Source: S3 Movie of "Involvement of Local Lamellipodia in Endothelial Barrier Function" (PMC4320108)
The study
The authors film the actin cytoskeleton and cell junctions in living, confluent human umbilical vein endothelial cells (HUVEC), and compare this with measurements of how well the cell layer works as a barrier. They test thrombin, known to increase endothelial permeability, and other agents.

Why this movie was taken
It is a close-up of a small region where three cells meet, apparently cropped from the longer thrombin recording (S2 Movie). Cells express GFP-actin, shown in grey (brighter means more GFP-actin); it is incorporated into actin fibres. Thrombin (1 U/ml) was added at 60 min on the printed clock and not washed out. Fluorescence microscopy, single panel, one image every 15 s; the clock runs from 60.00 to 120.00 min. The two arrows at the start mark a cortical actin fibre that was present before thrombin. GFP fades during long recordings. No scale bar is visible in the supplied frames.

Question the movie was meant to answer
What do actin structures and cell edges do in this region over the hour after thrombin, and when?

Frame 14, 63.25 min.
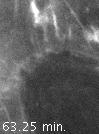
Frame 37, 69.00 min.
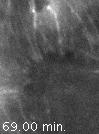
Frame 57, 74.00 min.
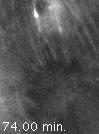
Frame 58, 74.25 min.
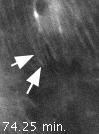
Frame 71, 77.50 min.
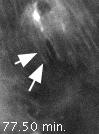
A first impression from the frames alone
Two-step border failure: the cortical fibre is lost early, but the gap opens abruptly about 15 min later when residual strands vanish. Seen: the arrowed fibre thins and breaks up by 63.25 min. A thinned zone with fine strands then lasts until about 78.50. The strands inside the slit disappear from 78.75, and the gap peaks near 81.25 (80.50 shows it large). Established: RhoA/ROCK contractility follows thrombin within minutes. Inference: loss of the cortical fibre permits opening but does not trigger it; the time to opening may be set by failure of a few load-bearing tethers, with load passing to the survivors as in a cascade. A late drop in adhesion, or focal contraction at the knot, could also be the trigger.

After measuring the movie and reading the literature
Thrombin gap: slow slit, then sudden opening
In 2 of 2 independent recordings with labelled actin, thrombin-treated blood-vessel lining cells first show a narrow slit crossed by fine actin strands and then, 17-19 minutes after thrombin, the slit widens rapidly into a large gap as the strands disappear; whether loss of the strands causes the opening was not tested.

What remains untested comes first: nothing here measures force, membrane or adhesion, so the proposal that the last strands hold the border and their failure opens it is inference. Strand loss and edge retraction cannot be separated at 15 or 30 s.

What is seen, in 2 of 2 independent GFP-actin events, is a slow phase followed by a fast one. In S3 the marked fibre loses most of its contrast within 3-6 min of thrombin. A slit is visible from about 73-74 min, passes 1 pixel in width at about 76 and 2 at 78.5, then reaches 15 by 80.75. The gap peaks near 81.25-81.5 min and closes by about 89-90. Strand ends withdraw in order outward from the slit over about 40 s, in this one event.

In S5 a new slit forms after thrombin, crossed by fine strands. Ridges along it are present at 37.00 min and nearly all gone at 37.50, whereas control lines inside the cell keep theirs; dark area rises by about half within 1 min. Two results weaken this repeat. Control lines show as many ridges before opening, so the number of strands means little. A hole beside this border existed before thrombin.

The first reader's 'loss' of the fibre should be 'fading'. In 36 of 36 mid-row tracking runs its faint trace leads to the right wall, which survives. Above row 36 tracking is unreliable and below row 48 the trace jumps. The paper's caption calls the earlier and later arrowed fibres one; I think that doubtful, not disproved.

Contraction or simple retraction remains a strong rival. In S3 the actin knot was already brightening at 74-77 min, though it was flat during the transition and rose mostly after withdrawal. In S5 the rim brightens only with opening. Late weakening of adhesion also fits in time: VE-cadherin breaks appear by 12.9 min in Fig 4B, without a wide gap.

The paper already reports sudden recoil of cortical fibres with retraction. Figs 1, 3 and 4 and S2, S4 and S5 Figs were opened; none plots the slit or strand loss. A published model already has load passing to neighbouring adhesions at vertices. What is left as new is descriptive: early fading, a slow slit, strand order in one event, and a similar but imperfect second event. It is a modest refinement of a known behaviour.

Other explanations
1. Edge retraction or contraction comes first and strands simply go with it: 0.4. For: inseparable in time; S3 knot brightens before opening. Against: S3 knot flat during the transition, main rise after withdrawal; S5 rim shows no rise before opening (81-86 through 37.00 min, then 98 and 122).
2. Adhesion falls late, without extra load: 0.2. For: VE-cadherin belt breaks by about 12.9 min after thrombin in Fig 4B, a similar delay. Against: no wide gap opened there; different cells. Can act together with the others.
3. Paper's account, recoil of a pre-existing cortical fibre: recoil of some pre-existing strand 0.6. The left strand is traceable back to 60.5 min as a separate line near x=33. That the arrows at 60 and at 74 min mark the SAME fibre is doubtful, 0.25: the 60-min fibre tracks to the opposite wall in 36 of 36 mid-row runs, but less reliably above row 36 and below row 48.
4. Focus or bleaching: below 0.03 for S3, since the neighbour keeps grey 55-58 and the gap refills. S5 has isolated blurred frames (49, 53, 54, 69) but frames 70-77 are evenly focused.

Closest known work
Nearest opened: PMC4320108 (source, opened): same S3 event, sudden recoil with retraction. Left as new: early fading of the marked fibre, the slow slit phase, strand order (1 event), and the matching sequence in S5. PMC6497229 (opened, passages): HUVEC gaps favour vertices; in its model rupture of one adhesion complex raises force on neighbours. This already contains the cascade idea, but as simulation and VE-cadherin gap counts, without actin strands followed through opening. PMC10870174 (opened, passages): contractility raises permeability in a mechanical model; no strand-level opening. Abstract openings only: PMC6125323 (RhoA activity and tension at junctions), PMC4750094 (early peripheral actin bundles after thrombin), PMC4661603 and PMC4947187 (tensile focal adherens junctions). PMC3308691 was unavailable, so the focal adherens junction literature was not properly checked.

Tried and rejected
Total loss of the marked fibre: not supported in rows 34-50 (36 of 36 tracks persist), unsettled elsewhere. One-step opening at 78.75: rejected. 'Four tethers' in S5 as a special count: withdrawn, control lines give 2-5. S5 as a clean intact-border repeat: withdrawn, a hole pre-existed. Knot contraction as plain trigger: not supported by timing, not excluded. Automatic detection of the S5 thrombin label failed, so 20 min rests on the caption; the label is visible at 23.5 min. Fixed cut-off of 45 in S3 was noisy before 77 min and unused. S5 times are read from stamps, not frame number.

